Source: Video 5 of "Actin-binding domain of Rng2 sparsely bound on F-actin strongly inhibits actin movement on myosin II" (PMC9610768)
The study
The authors use purified proteins, with no cells, to test how Rng2CHD, the actin-binding domain of the fission yeast IQGAP protein Rng2, affects actin filaments and their interaction with myosin II.

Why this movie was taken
It is the control without Rng2CHD (0 nM) for a "landing assay" in which the salt concentration is varied, because the weak binding of myosin to actin is electrostatic. Rabbit skeletal muscle actin filaments (10 nM), labelled with rhodamine phalloidin (shown in grey; bright lines are filaments), are in solution in a flow chamber whose surface is coated with heavy meromyosin (HMM), a motor fragment of rabbit skeletal muscle myosin II. The buffer contains 1 mM ATP. It is a single fluorescence view with printed labels: first 75 mM KCl, later 25 mM KCl, the standard condition. Scale bar 10 µm. Playing speed is 7.5×; no clock is printed, and the frame interval is not stated for this movie (4 frames per second is given for the standard motility assays).

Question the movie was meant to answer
How do actin filaments in solution interact with the HMM-coated surface at each KCl concentration when no Rng2CHD is present?

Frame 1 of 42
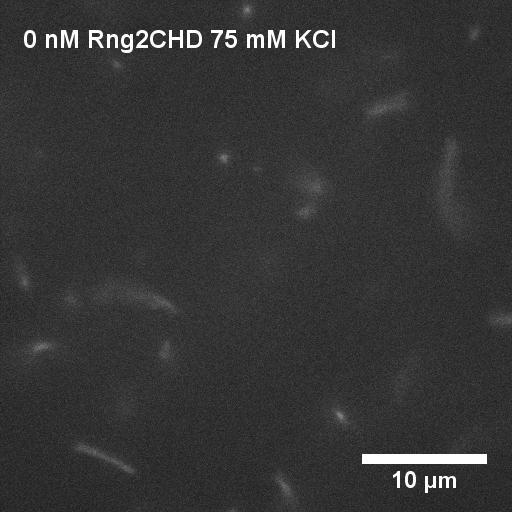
Actin filaments here meet a lawn of HMM, the two-headed motor fragment of muscle myosin II, with 1 mM ATP as fuel. In the ATP cycle, each head spends most of its time with ATP or ADP·Pi bound, touching actin only weakly and briefly, largely through charge attraction. Phosphate release then leads to strong binding and a power stroke, after which fresh ATP detaches the head. A filament drifting in from solution must therefore be caught by weak contacts before enough heads can hold and slide it. Added KCl screens those charges, so this control asks how well unmodified actin, without Rng2CHD, lands at 75 mM and then at 25 mM KCl.

At 75 mM KCl, most filaments appear to be still in solution rather than held along the surface. Several are faint and blurred, and two long ones are sharper at one part than another, as expected if they tilt or bend through the focal depth or fluctuate during the exposure. One straight filament about 5 µm long is crisp along its whole length, so it probably lies close to the HMM, but a single frame cannot say whether it is bound, gliding or passing by. The compact spots may be short fragments or filaments seen nearly end-on.

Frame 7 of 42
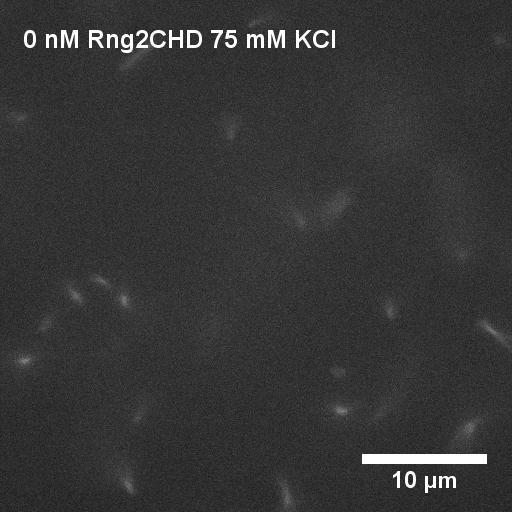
The filaments are mostly diffusing past the HMM rather than being held and driven by it. The crisp 5 µm filament settles the earlier question: it swings from a shallow to a steep angle, then tilts and blurs out of focus, so it was passing close to the surface without stable capture. The long filaments also bend and turn, with first one part and then another coming into focus. Such tumbling fits thermal motion; myosin-driven gliding would instead show a filament staying sharp and advancing along its own axis, which none clearly does.

Probably, at 75 mM KCl with ATP present, charge screening makes weak head contacts too few or too brief to hold a filament until several heads engage. A few short filaments, including one just left of the scale bar, stay within a micrometre or two while changing orientation. They could be held briefly at one point, but slow diffusion over this short interval would look similar.

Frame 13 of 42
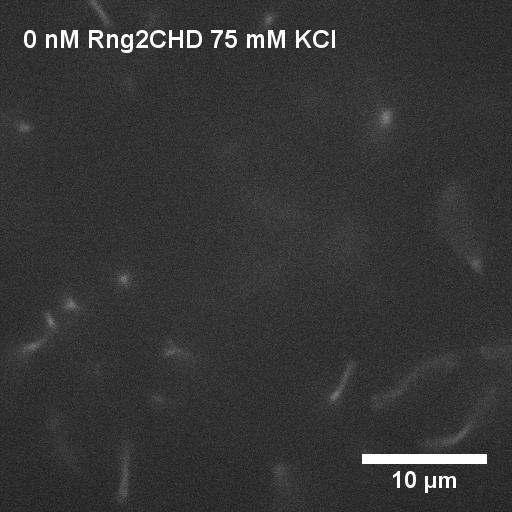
The filaments still reach the HMM surface without being captured, so encounter is not what is missing at 75 mM KCl; the contact does not last. The long filament just above the scale bar shows this best. It comes into focus until about 7 µm of it lies nearly flat, then bends and blurs again within two frames. Two filaments near the centre likewise sharpen and are then lost from focus. Even a long stretch of actin near many heads is evidently not held, probably because weak contacts at this salt release before enough heads engage.

The short filament left of the scale bar now looks less like a tethered one. Its bright part had stayed within about 0.6 µm up to frame 7, but since then it has wandered by 1-2 µm while the rest swings from shallow to steep. Pivoting about one fixed point would not carry it that far, although a hold during the first frames is not excluded. No filament shows sustained sliding along its own axis, so I see no sign of productive power strokes.

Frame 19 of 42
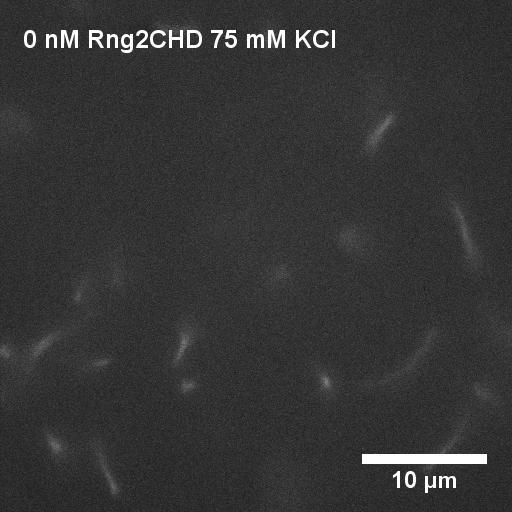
At 75 mM KCl the actin filaments still behave as free polymers next to the HMM lawn: they rotate, bend and leave focus, and none accumulate on the surface. The 7 µm filament above the scale bar makes the longest approach. It straightens and sharpens along most of its length, but then shifts sideways, bows and fades without advancing along its axis. The long filament at the right edge also keeps its place, yet its curvature and focused part keep changing. Slow diffusion explains this better than capture, since long filaments in the study's clip without HMM linger and flex in much the same way.

The tether idea left of the scale bar weakens further. The short filament shrinks to a compact spot as it tilts, and its bright end drifts about 2 µm, too far for one fixed attachment. Near the top, a compact spot blurs and then apparently returns as a straight 3 µm filament, suggesting that some spots are filaments seen end-on. Weak head contacts may still occur, but any are probably too brief to see here.

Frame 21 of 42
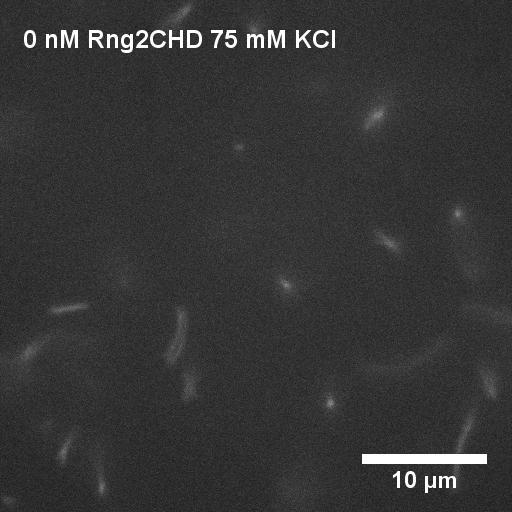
At 75 mM KCl, actin filaments still reach the HMM lawn and leave it without being captured. A 4-5 µm filament left of centre shows this best: it lies flat and sharp along its whole length for one frame, then rotates, bows and broadens in the next. Several strongly bound heads would have prevented that sideways motion, so any contacts were probably too weak or brief to build into a multi-head attachment.

Tilting is just as free. The 6 µm filament near the right edge collapses into a compact spot with a faint tail, which supports the end-on reading of some spots. A 3 µm filament at far left now lies flat, but one frame cannot show whether it is held. The former tether candidate drifts nearly another 2 µm, further weakening that idea. I see neither accumulation nor sustained sliding along a filament's axis.

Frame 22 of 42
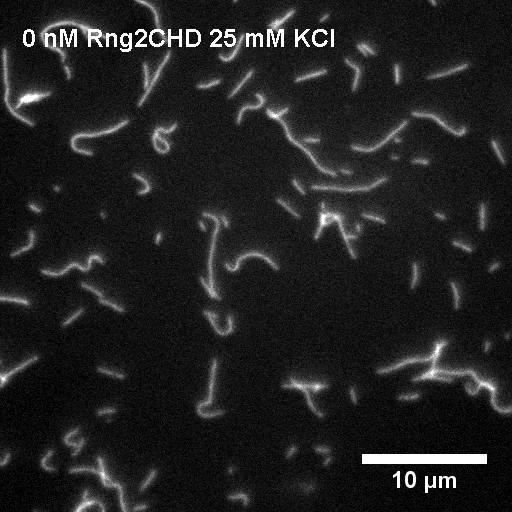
At 25 mM KCl, the HMM lawn holds actin filaments that it failed to keep at 75 mM. The label change marks a cut to a separate condition, so the landings themselves are not shown. Dozens of filaments now lie sharp along their whole length, including many only 1-2 µm long, and almost none is blurred or tilted. With less salt screening the charges, weak head contacts probably last longer or form more often, so several heads can engage before a filament diffuses away.

The filaments' shapes also suggest attachment at many points. Several form hooks, and one left of centre closes a loop little more than 1 µm across, much tighter than thermal bending usually makes stiff, phalloidin-bound actin. Heads pushing a filament whose front is turned or snagged could bend it this way, but gliding needs later frames. The bright junctions are probably crossing or clumped filaments. Some short pieces may be motor-broken fragments, though capture of existing short filaments is equally possible.

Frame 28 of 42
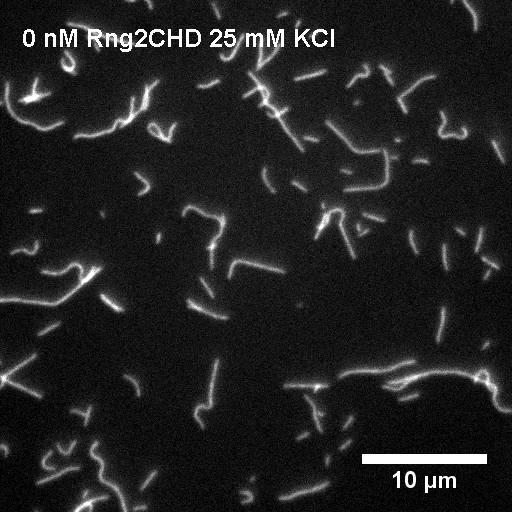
The HMM heads are now driving captured filaments, so at 25 mM KCl, weak contacts lead on to productive power strokes. Right of centre, two long filaments advance about 3 µm along their own lengths in opposite directions, each body following its leading end around bends while staying sharp. Randomly oriented heads can do this because each filament's polarity sets its direction.

A landing is also visible: left of the scale bar, a blurred filament becomes a sharp one about 4 µm long within one frame, consistent with capture from solution.

Motion is uneven. Several short filaments barely move, probably held by inactive, ATP-insensitive heads. Near the upper right, a filament's hooked end stays put while its rear advances, buckling the body and supporting the snagging explanation for hooks. The junction above the scale bar separates into filaments gliding apart, which favours crossing over stable crosslinking there, although breakage is not excluded.

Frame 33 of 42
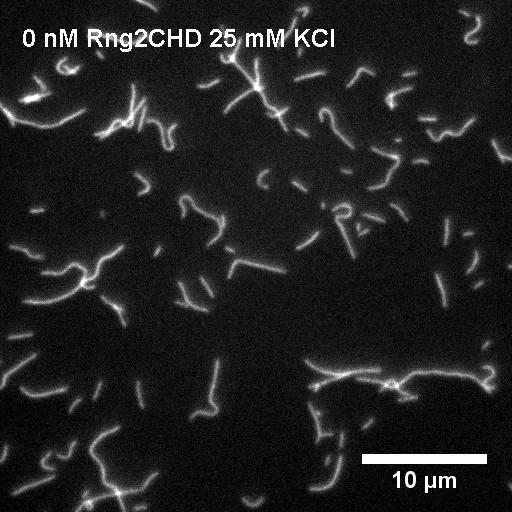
The HMM heads keep captured filaments both attached and moving at 25 mM KCl, so enough heads must rebind before others let go. One long filament above the scale bar advances steadily by about 0.5 µm per frame, roughly 2 µm/s if the standard 4 frames per second applies. Beside it, a filament nearly 4 µm long that had lain still since frame 22 begins to glide the opposite way at frame 29, just as the long one's tip reaches it. The two cross and neither stops. Whatever held the shorter filament has let go, so a stalled filament need not stay stalled; the timing of the contact may be coincidence. A bright spot along it stays behind, probably a very short filament that is still held.

Forces along each filament reshape it. Near the upper left, a loop opens into a wave, and above the scale bar a trailing end keeps advancing while the front tangles, as expected when heads push against a snag. The U shape right of centre separates into two filaments gliding apart, probably neighbours that had touched, though breakage remains possible.

Other filaments barely move over these frames, including a bent one near the centre, so inactive heads may pin them. A faint spot nearby disappears without visible capture, so landing is not assured even at this salt.

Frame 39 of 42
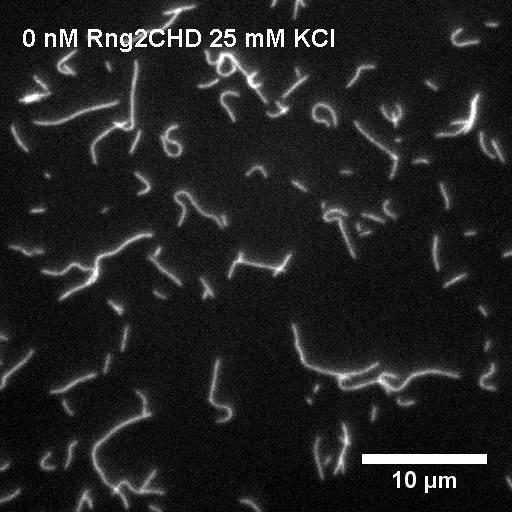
The HMM heads keep pushing along each filament, and what happens at the front probably decides whether that force becomes travel or bending. Right of centre, a bent filament slides around its corner: one arm lengthens by about 2 µm while the other shortens and the bend stays in place, as expected when the body follows a free leading end. Just above it, a hooked filament's rear advances by a similar distance but its tip gains little ground, so the body curls into a nearly closed loop. This supports making tight loops by motor force against a held front.

Freely gliding filaments, such as a long one at upper left, cover about 0.4 µm per frame, close to the earlier rate. Several short filaments remain pinned.

Near the upper right, a hazy glow sharpens beside a wavy filament into a thicker, brighter strand, probably actin landing from solution, although overlap of filaments already there may add to it.

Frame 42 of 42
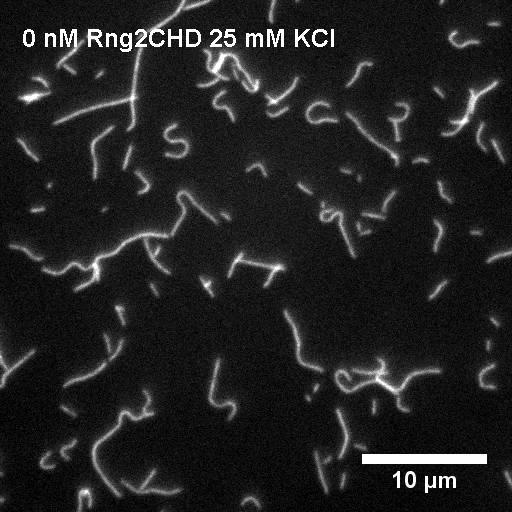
At 25 mM KCl, HMM heads keep carrying filaments along, and the same pushing that coiled them now also uncoils them. The nearly closed loop right of centre circulates along its own curve: its rear slides about 2 µm around while its tip moves out, leaving an open C. A "6"-shaped filament at upper left opens into an S. The tight bends are therefore reversible, so those fronts were probably snagged only temporarily.

Contacts between filaments look equally temporary. A long filament above the scale bar slides out of its overlap and separates. Left of centre, two filaments' tips meet and look continuous, but this need not be annealing. That long filament still covers about 0.5 µm per frame.

One 1 µm filament near the top left blurs, then reappears at another angle, probably because few heads reach it. Overall, this control shows unmodified actin captured and driven at 25 mM KCl, but not visibly at 75 mM.

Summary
HMM heads touch actin weakly and electrostatically until phosphate release strengthens binding and drives a power stroke, and ATP then detaches them. A filament must gather several such contacts before it can be held and slid.

At 75 mM KCl (frames 1–21; about 5 s if 4 frames per second applies), filaments diffused past the HMM. They came into focus, even 7 µm of one lying nearly flat around frame 10, then rotated, bowed or tilted away. None accumulated or clearly glided, and they looked much like filaments over a surface without HMM in the study's companion clip.

After the cut to 25 mM KCl (frames 22–42; a similar duration), dozens of filaments, many only 1–2 µm long, already lay sharp on the surface. Many glided along their own axes at about 0.4–0.5 µm per frame, roughly 2 µm/s at that rate. Filaments in the study's standard assay without Rng2CHD (Video 2) cover about 1 µm per frame, so either these are slower or the frame interval differs. They crossed one another and buckled into hooks and loops, some of which reopened. Several short filaments stayed pinned, and one stalled filament began to glide at frame 29. Less charge screening probably let weak contacts last longer or form more often, so multi-head attachment and productive strokes followed.

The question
Without Rng2CHD, actin filaments reach the HMM surface at 75 mM KCl but show no stable landing or movement (frames 1–21; especially 7, 13 and 21). At 25 mM they are captured and most longer ones glide (frames 22–42), with apparent landings at frame 28 and, less certainly, around frames 36–39.

The movie answers clearly for the qualitative contrast between these two salts, but only partly overall. Intermediate concentrations are absent, most landings preceded the 25 mM clip, and contacts shorter than a frame would be missed. It cannot show whether salt changes weak binding itself or a later step. Effects of Rng2CHD require the companion movie, where many filaments are held at 75 mM with 100 nM Rng2CHD.

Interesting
1. Two filaments, left of the scale bar and right of centre, keep one end in place (frames 22, 33, 42) while the other flips or curls. Their straight part may be pinned and the writhing part pushed toward it, much as simulated pinned filaments on motors rotate or beat (PMC12056559). Moderately sure. Test: mark filament polarity with labelled gelsolin.

2. Several short filaments stay put throughout frames 22–42, some of them bent, beside moving ones. ATP-insensitive heads probably hold them; in other work, removing or blocking such heads raised the fraction of moving filaments (PMC6494787). The filament freed at frame 29 shows that some holds are temporary. Fairly sure of the pinning, less of the cause. Test: block inactive heads with unlabelled actin, then count stationary filaments.

3. Short filaments are far more common at 25 mM. Motors may break snagged actin, as reported in other motility assays (PMC7948409), or low salt may capture short pieces that otherwise diffuse out of focus. Unsure: no break was clearly seen, the number of short pieces barely changed over the clip, and apparent splits left of the scale bar (frames 34–37) were longer filaments sliding off very short ones already there. Test: follow lengths from the first landing, with varied HMM density and an ATP-free comparison.

